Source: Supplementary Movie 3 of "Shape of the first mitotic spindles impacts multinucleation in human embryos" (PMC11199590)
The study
The authors stain donated, frozen-thawed human two-pronuclear zygotes with chemical live dyes, without injecting DNA or mRNA, and film chromosomes and microtubules through the first mitosis by confocal microscopy. They measure spindle shape (aspect ratio: long axis over short axis, 1 being close to a circle) and score the nuclei at the 2-cell stage.

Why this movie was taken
It is one representative embryo for comparing spindle shapes in the first division. There is no genetic manipulation or drug treatment. Two dyes are used: SPY505-DNA (DNA) and SPY650-Tubulin (microtubules); the colours are not stated, but from the frames DNA appears green and tubulin magenta. The paper notes that cytoplasmic granules also take up both dyes. Single merged panel, a 3D view of confocal stacks (60 sections, 1.25 µm apart), taken every 10–20 min. No clock or scale bar is visible in the frames supplied; the black corners are outside the imaged volume.

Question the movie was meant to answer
What shape does the spindle take during the first mitosis, how do its poles and the chromosomes behave, and what nuclei are present in the cells after division?

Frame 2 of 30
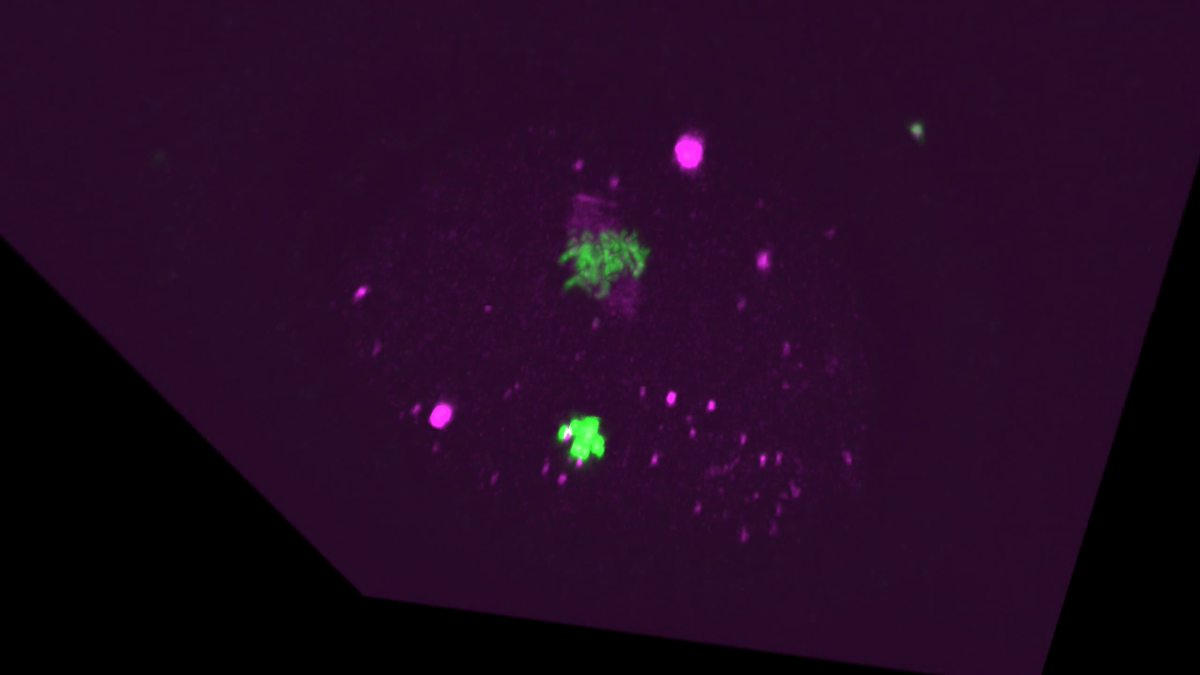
This human zygote is in its first mitosis, the division in which the maternal and paternal genomes, housed until now in two pronuclei, must be captured by one spindle and shared equally between two cells. In other work, human zygotes bring the pronuclei together, break down their envelopes and assemble microtubules around both chromosome sets. Sperm-derived centrosomes normally contribute to the poles, although poles can be poorly focused and errors at this division are common. The film asks what shape this spindle takes, whether its poles and chromosomes stay organised, and whether each daughter ends up with a single nucleus.

The embryo is already past pronuclear breakdown: SPY505-DNA shows separate, condensed, thread-like chromosomes in one group, with no pronuclear outline. Weak SPY650-Tubulin signal extends from two opposite sides of the group, so a bipolar spindle is forming; its end on one side looks broad rather than pointed. Chromosome arms still splay outward and no tight plate has formed, which fits prometaphase. Maternal and paternal sets cannot be told apart.

The compact, intensely stained DNA clump away from the spindle is probably polar-body chromatin. The scattered bright tubulin-dye spots are most likely cytoplasmic granules, not extra asters.

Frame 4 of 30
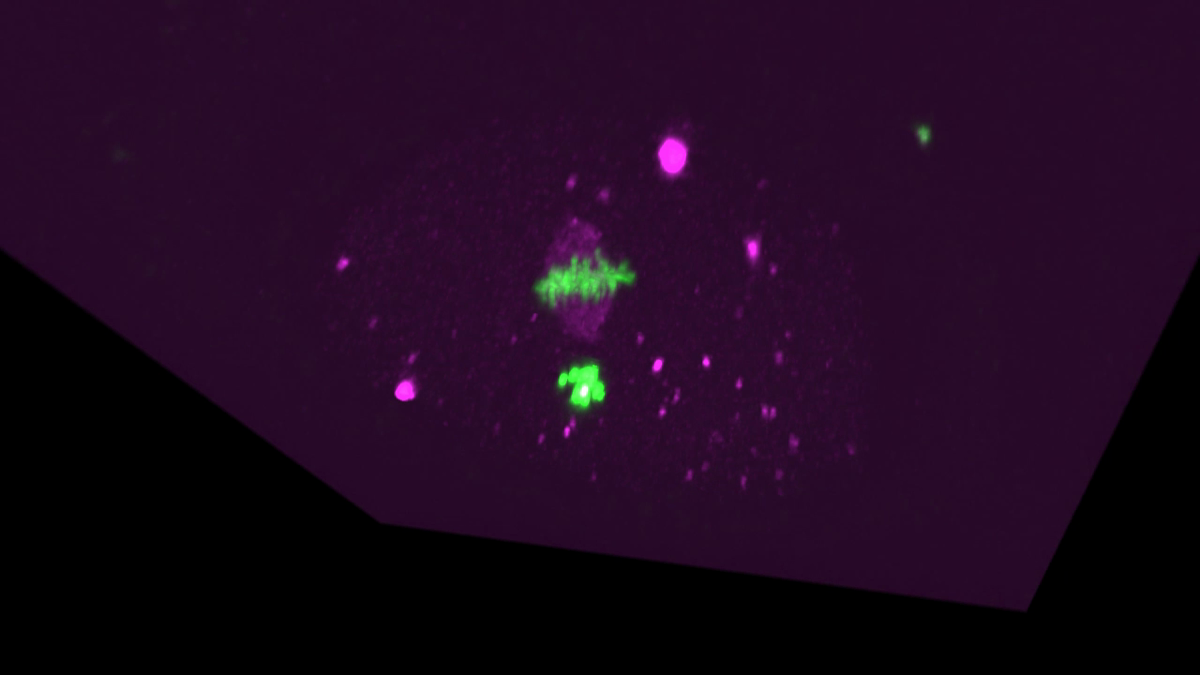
The chromosomes are congressing: the loose prometaphase group has become a band across the spindle's middle, already narrower one frame after the last note and now close to a metaphase plate. At 10–20 min per frame, this took roughly 20–40 min. The viewing angle also shifts, so some of the flattening, and the plate's apparent approach to the presumed polar-body chromatin, may be perspective.

Underneath, microtubules are probably capturing kinetochores from both sides, with motors and microtubule turnover balancing each chromosome at the equator. Arms still project from the band, as expected for long chromosomes held mainly at their centromeres, and no chromosome is clearly stranded near a pole.

SPY650-Tubulin has risen by about two thirds above the cytoplasm and now fills both half-spindles, giving an elongated bipolar spindle about 1.7 times as long as wide. It already tapers toward both poles, but one pole is still broad and holds two bright foci, so its microtubule ends are probably not yet fully gathered. No strong astral arrays are visible, though the weak signal could hide them. The plate spreads roughly a quarter wider than the visible microtubules, so its outermost chromosomes may be less securely attached. Sister chromatids have not separated.

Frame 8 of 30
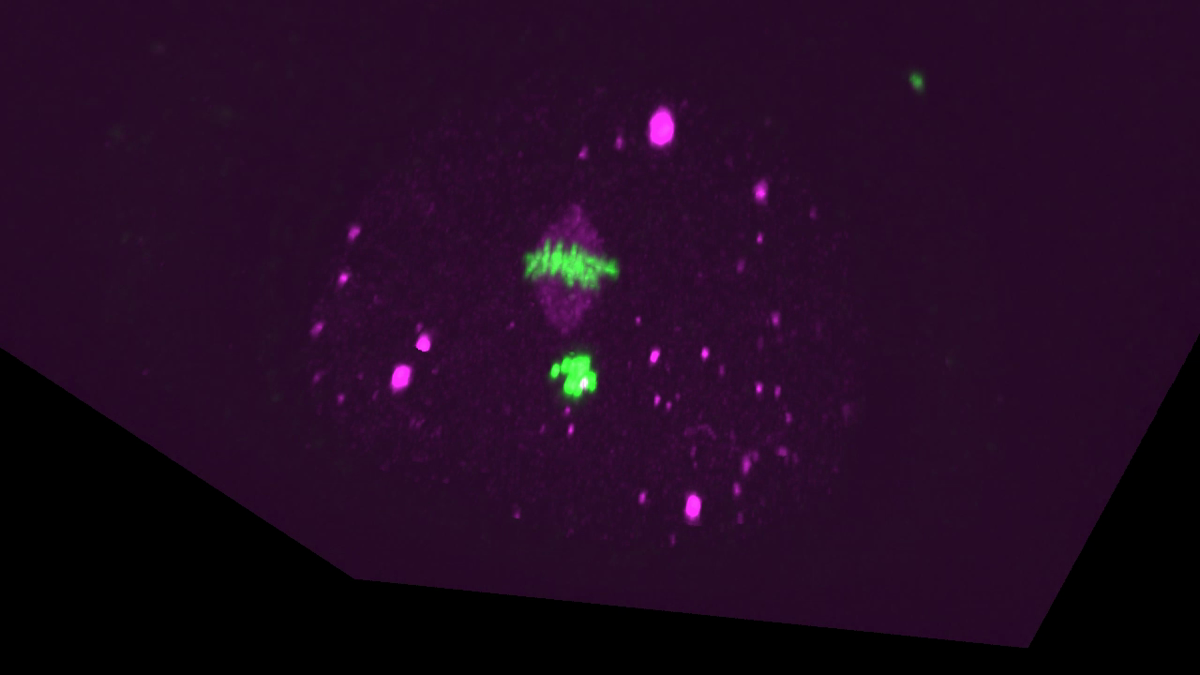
The zygote is holding at metaphase: over roughly 40–80 min, SPY505-DNA shows a single plate across the spindle's equator, with no sister separation and no chromosome clearly stranded near a pole. Kinetochores are probably still gaining or correcting attachments while the spindle assembly checkpoint restrains the anaphase-promoting complex, though a checkpoint-independent delay could look the same. The plate's ends still reach beyond the main microtubule mass, but the overhang has narrowed from about a quarter of the spindle's width to about 15%, so attachment there looks less doubtful.

The spindle's overall proportions have barely changed, still about 1.7 times as long as wide. What has been refined is the broad pole: its two foci gave way to a single tip within one frame, leaving a diamond with SPY650-Tubulin tapering toward both poles. Dynein and NuMA could be gathering microtubule minus ends there, as in other cells, but part of the change may come from the shifting 3D view. No asters are obvious. Plate and spindle axis turn the same way, the axis by about 10° and the plate by nearer 20°, so the plate has settled square across the axis. This fits a coupled structure that is still adjusting, and perhaps rocking in the cytoplasm.

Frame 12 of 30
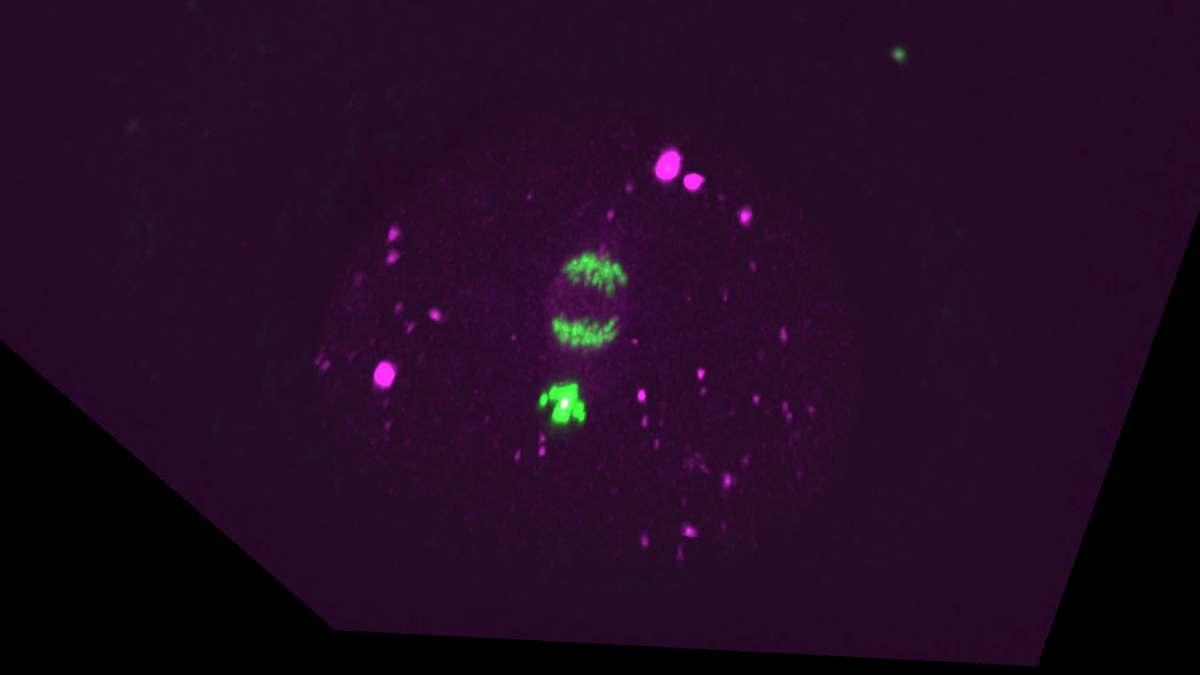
The zygote has entered anaphase. The plate held through three more frames, and in the last of them the spindle broadened, its length-to-width ratio falling from about 1.7 to 1.4, although a turn in the view could contribute. Then between one frame and the next (10–20 min) the sisters parted into two similar-sized groups. This abrupt release fits APC/C activation, with securin and cyclin B destroyed and separase cutting cohesin. Metaphase therefore lasted at least about 70–140 min.

The two groups now lie about half a metaphase-spindle length apart, each narrower than the old plate, as expected if kinetochore fibres draw chromosomes toward the poles. Both bow toward their poles, with outer chromosomes or their arms trailing. Still, none is clearly left in the gap, which weakens my earlier worry about their attachment, although small laggards could be hidden.

The compact diamond has dissolved into an oval midzone between the groups, probably antiparallel microtubules that could push them apart. Beyond each group a weak, diffuse SPY650-Tubulin signal now fans into cytoplasm that was at background one frame earlier, probably growing asters. A short, bright tubulin rod points outward from one pole; a similar streak crossed the broad pole in prometaphase. It may be a stable bundle or a remnant of the sperm tail. No furrow is visible yet.

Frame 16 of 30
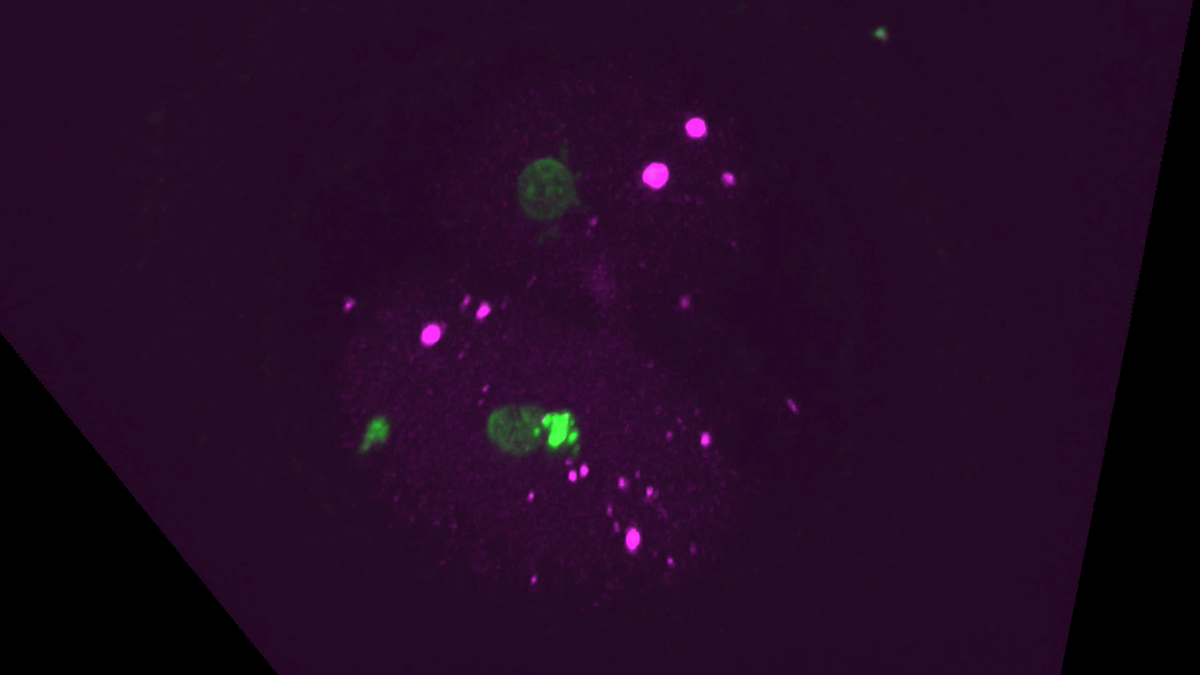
The zygote has finished mitosis and become two cells, each with one large nucleus. For two frames the sister groups drew about half as far apart again, compacting into cups on either side of the midzone, while SPY650-Tubulin spread diffusely into the cytoplasm, as expected for enlarging asters that help place the furrow. By the second of these frames one flank was already denting, 20–40 min after the sisters were first seen apart; other human zygotes average about 45 min from anaphase onset to furrowing [PMC9643329]. Within the next 10–20 min the groups' separation roughly doubled, the cytoplasm gained a clear waist, and the groups became round, dim nuclei. Falling Cdk1 activity probably drove this switch, letting envelopes reseal, chromatin decondense and RhoA-driven actomyosin constrict the cortex.

Between the nuclei, SPY650-Tubulin has shrunk to a small patch, likely midzone microtubules compacted towards a midbody; final abscission cannot be judged. The nuclei keep moving apart, though the view also rotates. Brighter DNA spots now inside them may be chromatin around nucleolar precursors.

The nuclei look similar in size. Faint DNA-dye wisps beside the one farther from the intense clump could be granules or small micronuclei. A second DNA mass came into view at the cell's margin as the furrow began, inside a small patch of faint tubulin-dye signal. That suggests another polar body turning into the imaged volume rather than lost chromosomes, but its origin was not seen.

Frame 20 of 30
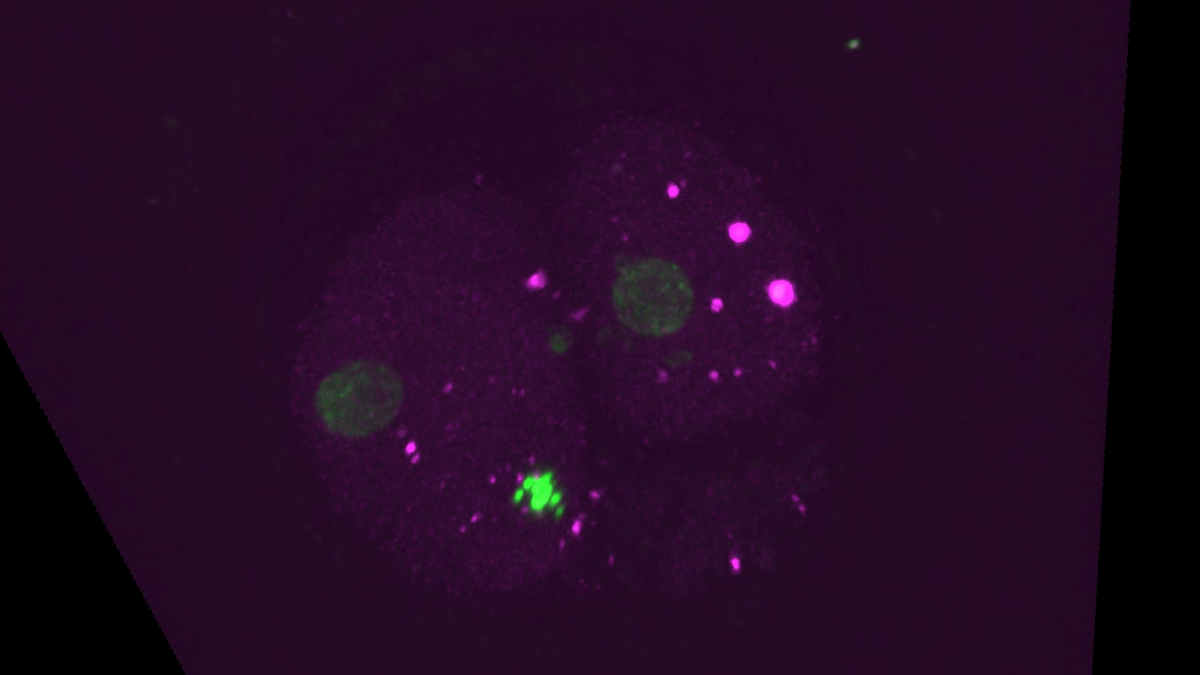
Both daughter cells are settling into interphase, and their nuclei are expanding. Each has widened by roughly 30–50% over 40–80 min, but not in step: the nucleus near the intense clump widened by over a third within one frame, while its sister caught up only by the end. Nuclear pores are probably importing protein and water as chromatin decondenses. SPY505-DNA dimmed steadily in the first nucleus but dipped and then recovered in its sister, so viewing depth as well as dilution of the DNA affects brightness.

The midzone patch vanished within one frame, so those microtubules have probably disassembled. A dark cleft now separates the cells, but a thin bridge could remain. One nucleus lies near its cell's outer margin, so it has not centred.

A compact DNA-dye dot sat against the edge of the nucleus near the clump for three frames, lacking the tubulin dye that marks the granules, and is no longer distinct. It could be a small micronucleus or a nuclear bleb, later hidden or reabsorbed.

The second DNA mass lost most of its brightness over two frames and became small and rounded, and now appears near the cleft. It jumped between frames, so the bright and dim bodies may not be the same object. It may be decondensing second-polar-body chromatin or a separate small nucleus in a blastomere. Faint wisps persist around the other nucleus, keeping micronuclei possible. A dim third lobe without a visible nucleus could be a cytoplasmic fragment.

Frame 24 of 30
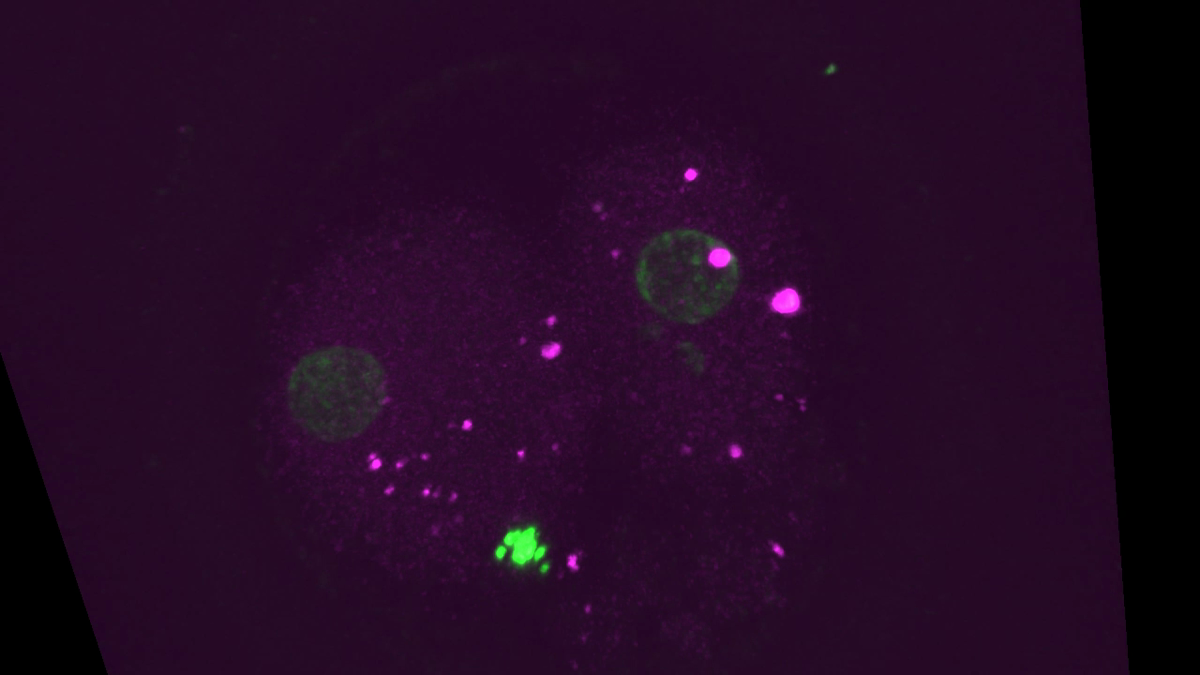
Both daughter cells remain in interphase, and their nuclei are still growing, but more slowly than before: each has gained roughly 15–25% in diameter over another 40–80 min. Continued import and added envelope membrane probably drive this. In the nucleus nearer the faint wisps, SPY505-DNA now forms a thin rim with small internal spots around a dimmer interior. This suggests chromatin is gathering at the envelope and perhaps around nucleolar precursors. The other nucleus stays more even and has rounded up. Neither shows condensing chromosomes, and no new spindle has appeared; DNA replication may be under way, but these dyes cannot show it.

The small DNA mass near the cleft became irregular, then could no longer be picked out at its former position. With the wisps also changing shape, this weakens my reading of a separate small nucleus or decondensing polar body, although rotation may hide it. The wisps could be dye-stained organelles, but micronuclei are not excluded. The tubulin-dye granule over one nucleus probably lies in front of it. The intense clump stays condensed, as expected for inactive polar-body chromatin.

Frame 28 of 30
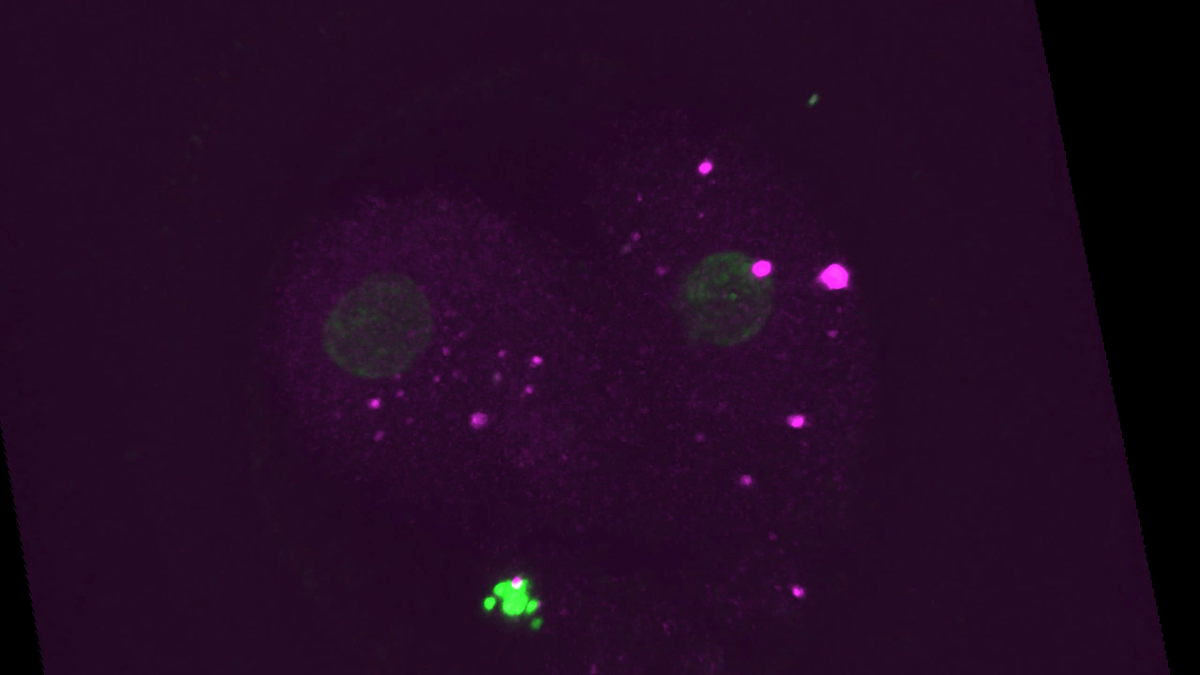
Both daughter cells remain in interphase, and nuclear growth is levelling off. The nucleus without wisps gained only about 10% in diameter over another 40–80 min, while its sister stayed the same size or looked slightly smaller. Import and envelope expansion are probably nearing a balance with the cytoplasmic supply. SPY505-DNA dimmed by about a fifth in the larger nucleus but hardly at all in its sister, which stayed patchy. The sister's rim is thinner and uneven: on the way it thickened into a crescent along one side, and one bright internal spot persists. Chromatin may therefore still be gathering at part of the envelope, although the turning view changes how much rim is seen.

The wisps kept changing shape and side around that nucleus, and none is now clearly separate. This shifting suits loose cytoplasmic material or nuclear blebs better than compact, enclosed micronuclei. However, the wisps carry DNA dye without the tubulin dye that marks the granules, so they are not ordinary granules, and a micronucleus behind the nucleus could be missed. The tubulin-dye granule has slid to the nuclear edge, supporting its place outside the nucleus.

The intense clump kept its shape and now appears beyond the cell's margin, strengthening the polar-body reading. Each cell still shows one main nucleus.

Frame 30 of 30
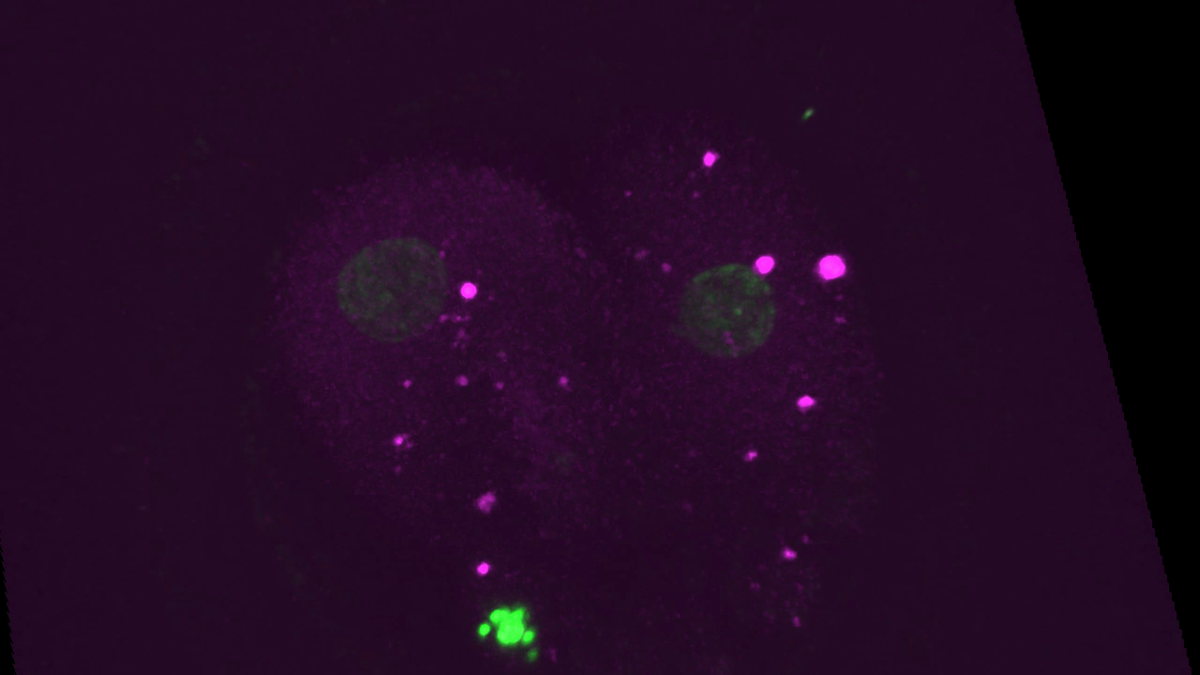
Both daughter cells remain in interphase, and their nuclei have reached a size plateau: over the last 20–40 min neither changes diameter appreciably, and neither condenses chromosomes or builds a spindle. The smaller nucleus still shows a SPY505-DNA rim and keeps one small internal spot, so chromatin may well gather at the envelope and around a nucleolar precursor. A faint DNA-dye tail still touches that nucleus and shifts around its edge. It could be a nuclear bleb or DNA-dye-stained organelles such as mitochondria; its loose, changing shape suits a compact micronucleus less well but does not exclude one. A very dim haze near the cleft could be a remnant of the lost small mass.

Beside the larger nucleus, a diffuse tubulin-dye patch has become a compact granule, perhaps organelles clustering, or simply a rotated view.

Overall, this embryo used a bipolar, diamond-shaped spindle, aligned its chromosomes without obvious laggards, and produced one main nucleus per cell. Normal chromosome number cannot be concluded from that.

